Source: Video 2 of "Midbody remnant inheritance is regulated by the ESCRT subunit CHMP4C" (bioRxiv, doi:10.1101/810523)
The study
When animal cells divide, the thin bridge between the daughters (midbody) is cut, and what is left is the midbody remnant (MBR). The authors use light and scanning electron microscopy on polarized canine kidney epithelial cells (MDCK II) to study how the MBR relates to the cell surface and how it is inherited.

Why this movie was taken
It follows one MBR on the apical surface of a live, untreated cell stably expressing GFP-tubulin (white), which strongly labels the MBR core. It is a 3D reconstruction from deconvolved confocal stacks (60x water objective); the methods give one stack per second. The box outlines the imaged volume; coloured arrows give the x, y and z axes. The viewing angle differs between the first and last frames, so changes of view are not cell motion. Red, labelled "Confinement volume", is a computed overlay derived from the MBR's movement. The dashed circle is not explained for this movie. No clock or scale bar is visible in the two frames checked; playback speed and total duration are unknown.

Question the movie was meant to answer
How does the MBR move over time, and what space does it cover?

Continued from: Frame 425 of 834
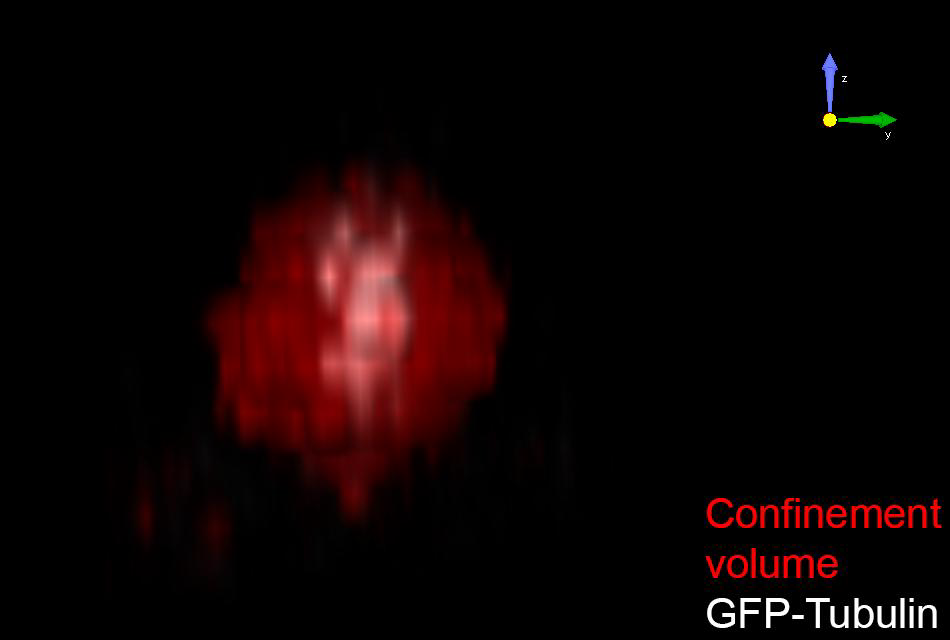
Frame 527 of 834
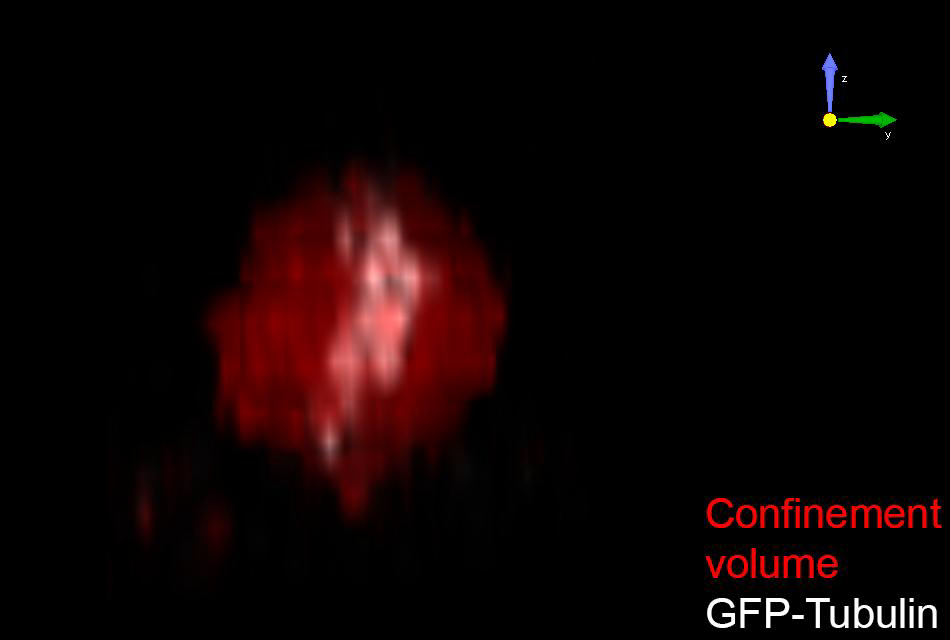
The midbody remnant (MBR) crosses its territory and comes back, the test set at the start. The recording is still running backward, from 178 to about 116 seconds, so this is a clearer side view of swings already seen and not new evidence. In true order the core leaves the middle near 118 seconds, spends most of 119 to 134 at one edge, crosses to the other side by 145 to 148, and then jostles back around the middle, its centre spanning about 1.65 µm. A round trip in well under a minute is what an elastic restraint would produce under thermal buffeting.

At the far edge the core sits about 0.3 to 0.4 µm lower than near the middle, and thin tubulin pieces trail inward beneath it. On the opposite side, at about 145 seconds, a thin piece again slants from beneath the core toward the middle, and at 116 a tail ends close to the territory's lower point. Tails pointing inward from both sides, together with the dip, suit a flexible stalk that may contain residual bridge microtubules. The tails do not appear every second, and motion during scanning could imitate some of them, so microvillar trapping is less likely but not excluded.

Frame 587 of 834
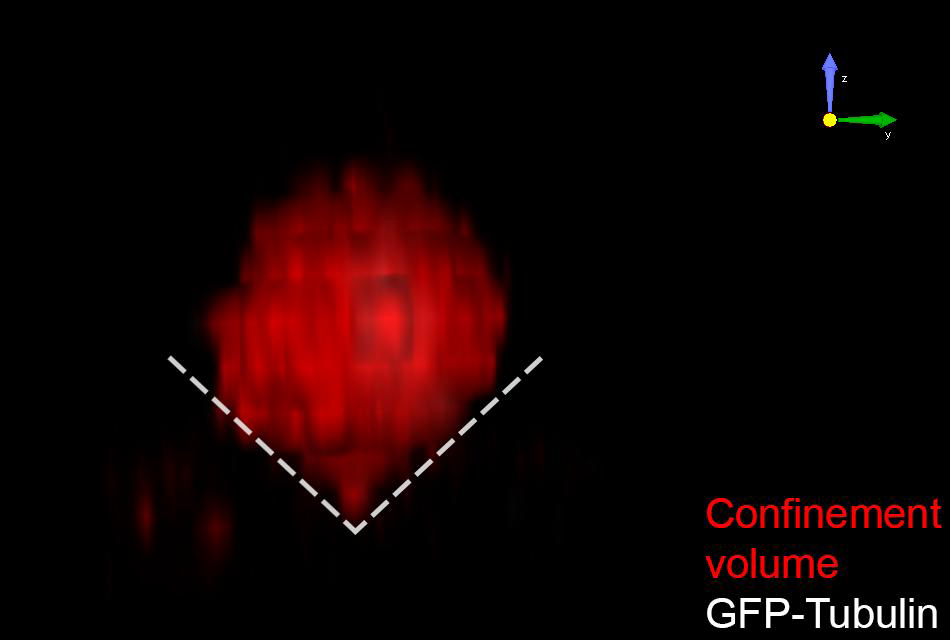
The midbody remnant (MBR) reverses its lean and crosses its territory again, moving as a body held from below would. The recording still runs backward, from 116 to about 90 seconds. Read forward, the core goes from the middle out to one side, by 101 seconds has swung about 1 µm across this view with its upper part tipped away and its narrower lower end near the middle, and has returned by 116. From 101 to 113 it was also displaced by 0.75 to 1.05 µm in depth, so its lower end only seems to stand over the territory's low point.

Over the whole side-on replay, the lowest part of the core moves only about 0.7 times as far as its centre, while the upper part moves slightly farther than the centre. Motion during scanning should blur top and bottom alike, so this difference favours a swing about something low. One faint lower piece at the end points outward, so not every tail marks a stalk.

The core then fades as the overlay strengthens, which is display, not tubulin loss. The added V has its apex at the lower point, apparently the authors' proposal of a cone of movement from an anchor. Its roughly 90° spread includes the core's width; the centre probably swings through only about 45°. A membrane stalk is now the simplest explanation, but the anchor itself remains unseen.

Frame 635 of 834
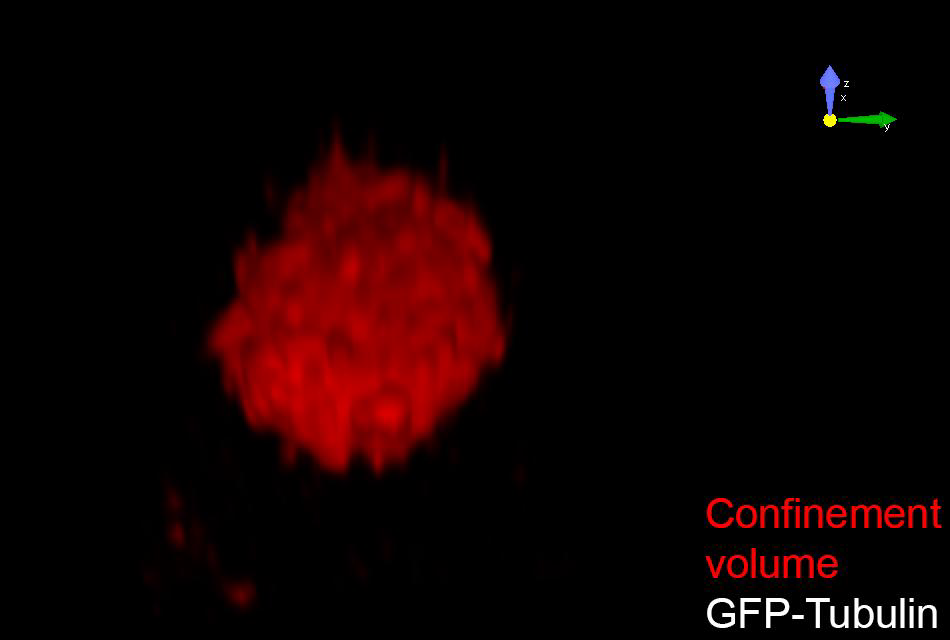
The midbody remnant (MBR) makes no new movement here: its core has faded out along with the V, leaving only the map of its past positions, and the changing outline comes from the view tilting to look down on the cell. That tilt reveals the direction missing from the side view. If the remnant had swung in one plane, like a hinged rod or a particle in a narrow groove, its territory should look flatter from this angle. Instead it stays broad and rounded and keeps about the same apparent height, so the remnant has probably explored both directions across the apical surface.

The lower point slips behind the near lower edge as the view rises, so it lies set back beneath the territory, probably nearer its middle. Sideways freedom all round a low point suits a flexible stalk, and supports reading the V as a slice through a cone. A roomy pen of microvilli could also allow it, and the anchor remains unseen.

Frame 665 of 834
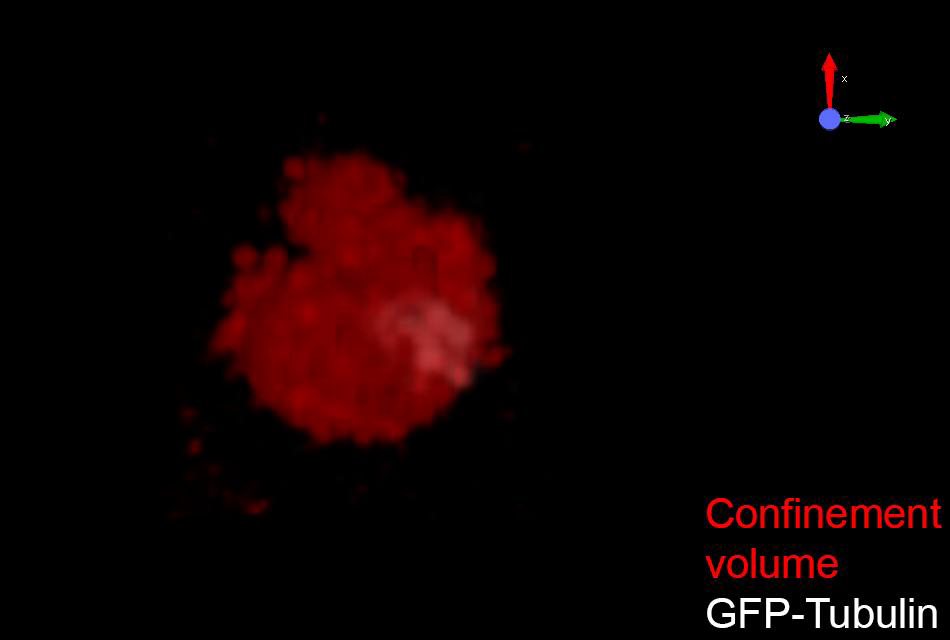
The midbody remnant (MBR) proves to have roamed in both directions across the apical surface. Seen from straight above, its territory spans about 3 to 3.5 µm along both x and y, which confirms the two-directional freedom inferred during the tilt and no longer depends on the blurred z axis. That excludes a simple hinge or groove.

The territory is not an even circle, however: a lobe little wider than the core projects from one side, next to a notch. A few rare excursions could have made the lobe, leaving the notch unvisited by chance, but neighbouring microvilli could also block part of a flexible stalk's swing.

The tubulin core fades back in roughly 0.8 µm off-centre, near the edge; this is display, not arrival. The low point is now hidden beneath the territory, as an attachment there would be, while the weak tubulin specks lie outside it and so are unlikely to mark the anchor. A stalk remains favoured but unseen.

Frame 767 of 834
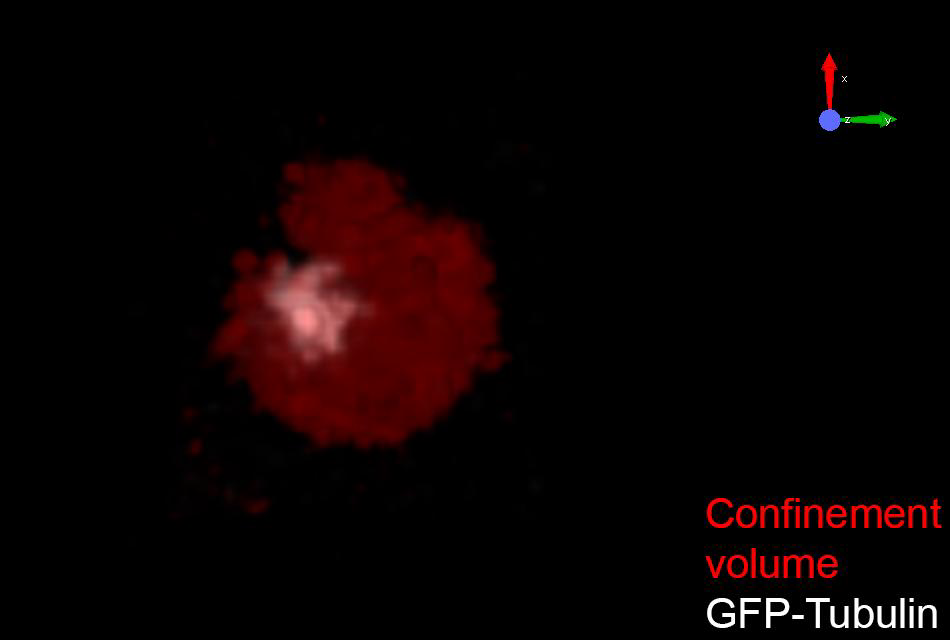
The midbody remnant (MBR) roams over its territory in both directions. The recording now runs forward again, seen from above, from 89 to about 145 seconds. The core starts about 0.9 µm out on one flank, then at 101 seconds jumps into the projecting lobe and stays there until 113. It passes within about 0.25 µm of the centre near 115, spends most of 119 to 134 back on the first flank, and reaches the opposite side by 145. The whole core enters the lobe, so the lobe is a real excursion, not background. It was apparently filled by this single 12-second stay, and the core came back out as an elastic restraint would require.

Matched with the side view of the same seconds, the core sits about 0.4 µm lower when more than about 0.95 µm from the centre than when within 0.45 µm. Moving on a dome, highest in the middle, is what a body on a central stalk should do; a pen of microvilli gives no obvious reason for it.

In the lobe, faint tubulin pieces trail from the core toward the middle, as a core tilting outward would show, although motion during scanning could contribute. The steps are mostly about 0.3 µm per second, well below free diffusion. The stalk itself remains unseen.

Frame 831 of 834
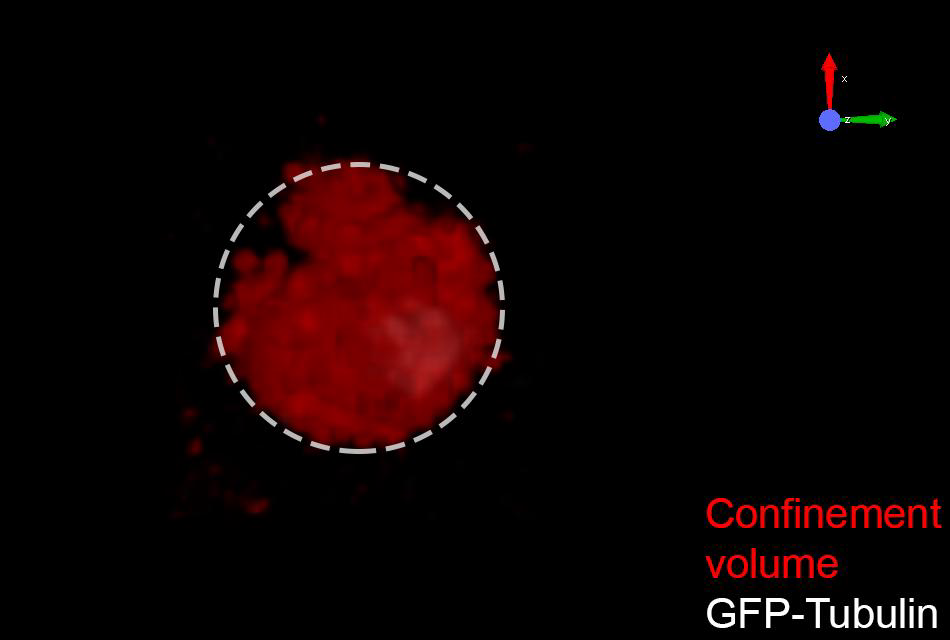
The midbody remnant (MBR) spends the last 35 seconds, from 145 to 180, in the half of its territory away from the lobe. From one flank its core comes to within about 0.3 µm of the centre near 157 seconds, then wanders 0.3 to 0.8 µm out with repeated steps of about 0.6 µm, and at 178 to 179 jumps to the opposite flank, where the recording ends. Passing close to the middle and turning back near the edges is what thermal buffeting on a flexible central stalk should give, although a roomy pen of microvilli could do the same.

The core then fades as the overlay strengthens, which is display, not tubulin loss. The dashed circle probably idealizes the territory as the round base of the proposed cone. Allowing for the core's width, its centre ranges about 2 µm, while the notch stays empty.

The remnant thus behaves like a mobile but retained structure. In MDCK cells, removing it lowers the share of cells with a primary cilium (PMC7873843), so retention could matter. Membrane labelling or electron microscopy must show the stalk.

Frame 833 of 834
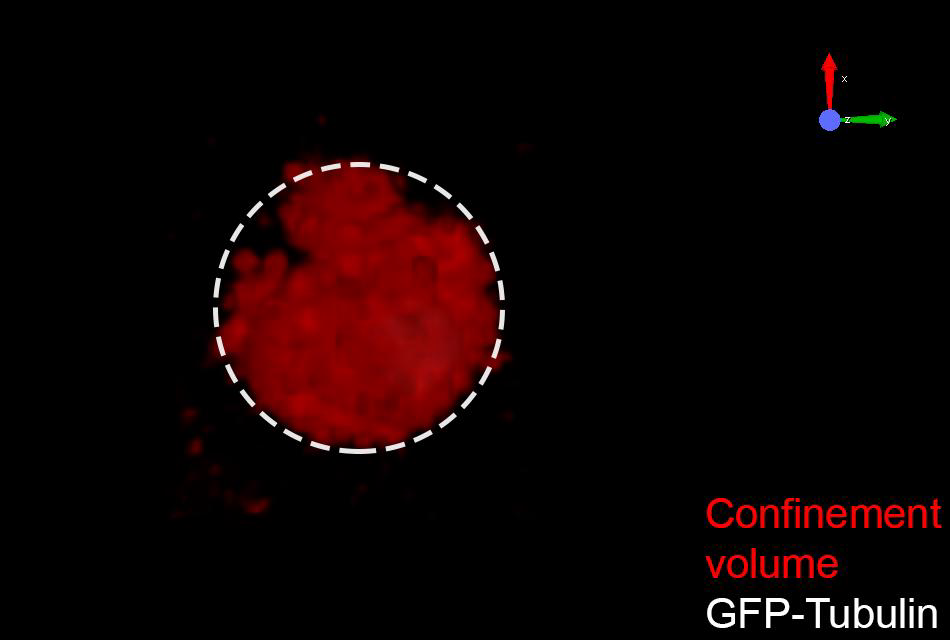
The midbody remnant (MBR) makes no new movement here: its core stays where it was and fades from display while the dashed circle sharpens, so this is neither tubulin loss nor departure.

The sharper circle does refine the reading of the territory. I described a lobe projecting from one side, but it reaches about the same distance from the centre as most other edges. The remnant's range is better seen as a disc with unvisited gaps on both sides of the lobe. A similar maximum reach in most directions is what a central, flexible stalk of limited length or tilt would impose, whereas a pen of microvilli would be round only by chance. The authors probably fitted the circle to these edges, so it is not independent evidence. The gaps could be undersampling in three minutes or neighbouring microvilli blocking the swing.

The movie therefore shows lasting, roughly radial confinement; the membrane stalk remains an inference.

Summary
The midbody remnant (MBR) is left when cytokinesis ends. Its core of bundled microtubules carries the GFP-tubulin signal, while its membrane is unlabelled. Here it stays mostly above weak, probably cytoplasmic, tubulin specks, as expected on an apical surface.

From 0 to 180 seconds the remnant jostles constantly but never leaves. It makes fast sideways excursions of about 0.6–0.8 µm, as at 0–1, 59–60, 91–94, 118–119 and 178–179 seconds. Its largest jump, about 1.2 µm at 100–101 seconds, is almost hidden in the turning view and is followed by a 12-second stay away from the middle. Thermal motion could drive all this, but a free particle this size should wander over 15 µm in three minutes, so something restrains it.

The later clips without a clock repeat the second half of the same recording: backward from the side (about 180 to 90 seconds), then forward from above (about 90 to 180). Together they give the path in three dimensions. The lower part of the core moves less than the upper, and the core dips as it swings outward. A flexible membrane stalk is the simplest explanation; microvillar trapping is less likely but not excluded. The dense core recurs throughout, so its bundle probably survives; ragged outlines mostly reflect movement during scanning.

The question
The MBR moves rapidly and repeatedly around one place, crossing its territory and returning. In the second half its typical displacement is about 0.4 µm after one second but levels off near 1.1 µm from about 18 seconds on. It covers a rounded space about 3.2–3.3 µm wide in both directions across the apical surface. Allowing for its own width, its centre ranges about 2 µm, with less than 1 µm of vertical movement, and it sits about 0.4 µm lower near the edge than near the middle. From the side the space narrows to a low point, compatible with swinging above an anchor.

The movie answers this partly: confinement is clear for this one remnant, but vertical extent is blurred and the restraint is unseen. Frames 101–409 show the timed motion, 425–575 the reversed side view and 675–823 the forward view from above. The V and circle are the authors' interpretation. Elsewhere, most MBRs of MDCK cells are reported to be joined to the plasma membrane by a membranous stalk, derived from the bridge arm that stays uncut (PMC7873843). In another recording of this study, the low end of an ESCRT-labelled remnant holds its place while its far rim circles around it.

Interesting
1. The remnant alternates between quieter spells and jumps, as at 84–95 and 100–113 seconds. This could be thermal motion or pushes from actin-driven microvilli. Confidence is good for the jumps and low for their cause, since about one stack per second undersamples them. Faster single-plane tracking, with and without actin or myosin inhibitors, would test it.

2. The disc has unvisited gaps on both sides of a lobe, and the lobe was apparently filled in one 12-second stay. Neighbouring microvilli might block part of the swing, but territory filled by so few visits makes chance undersampling the likelier reason. Confidence is low. Longer tracking with a microvillar label would show whether gaps persist and align with protrusions.

3. Faint tubulin tails recur beneath the core, some pointing inward from both sides, perhaps residual microtubules in a bridge arm. Yet a continuous microtubule this short is too stiff for thermal motion to bend it widely, so a stalk would need a flexible base or a microtubule-free segment. Confidence is low, because pieces also appear above and the tail can change sides within seconds. Membrane labelling, correlative electron microscopy and laser cutting of any stalk would test this.

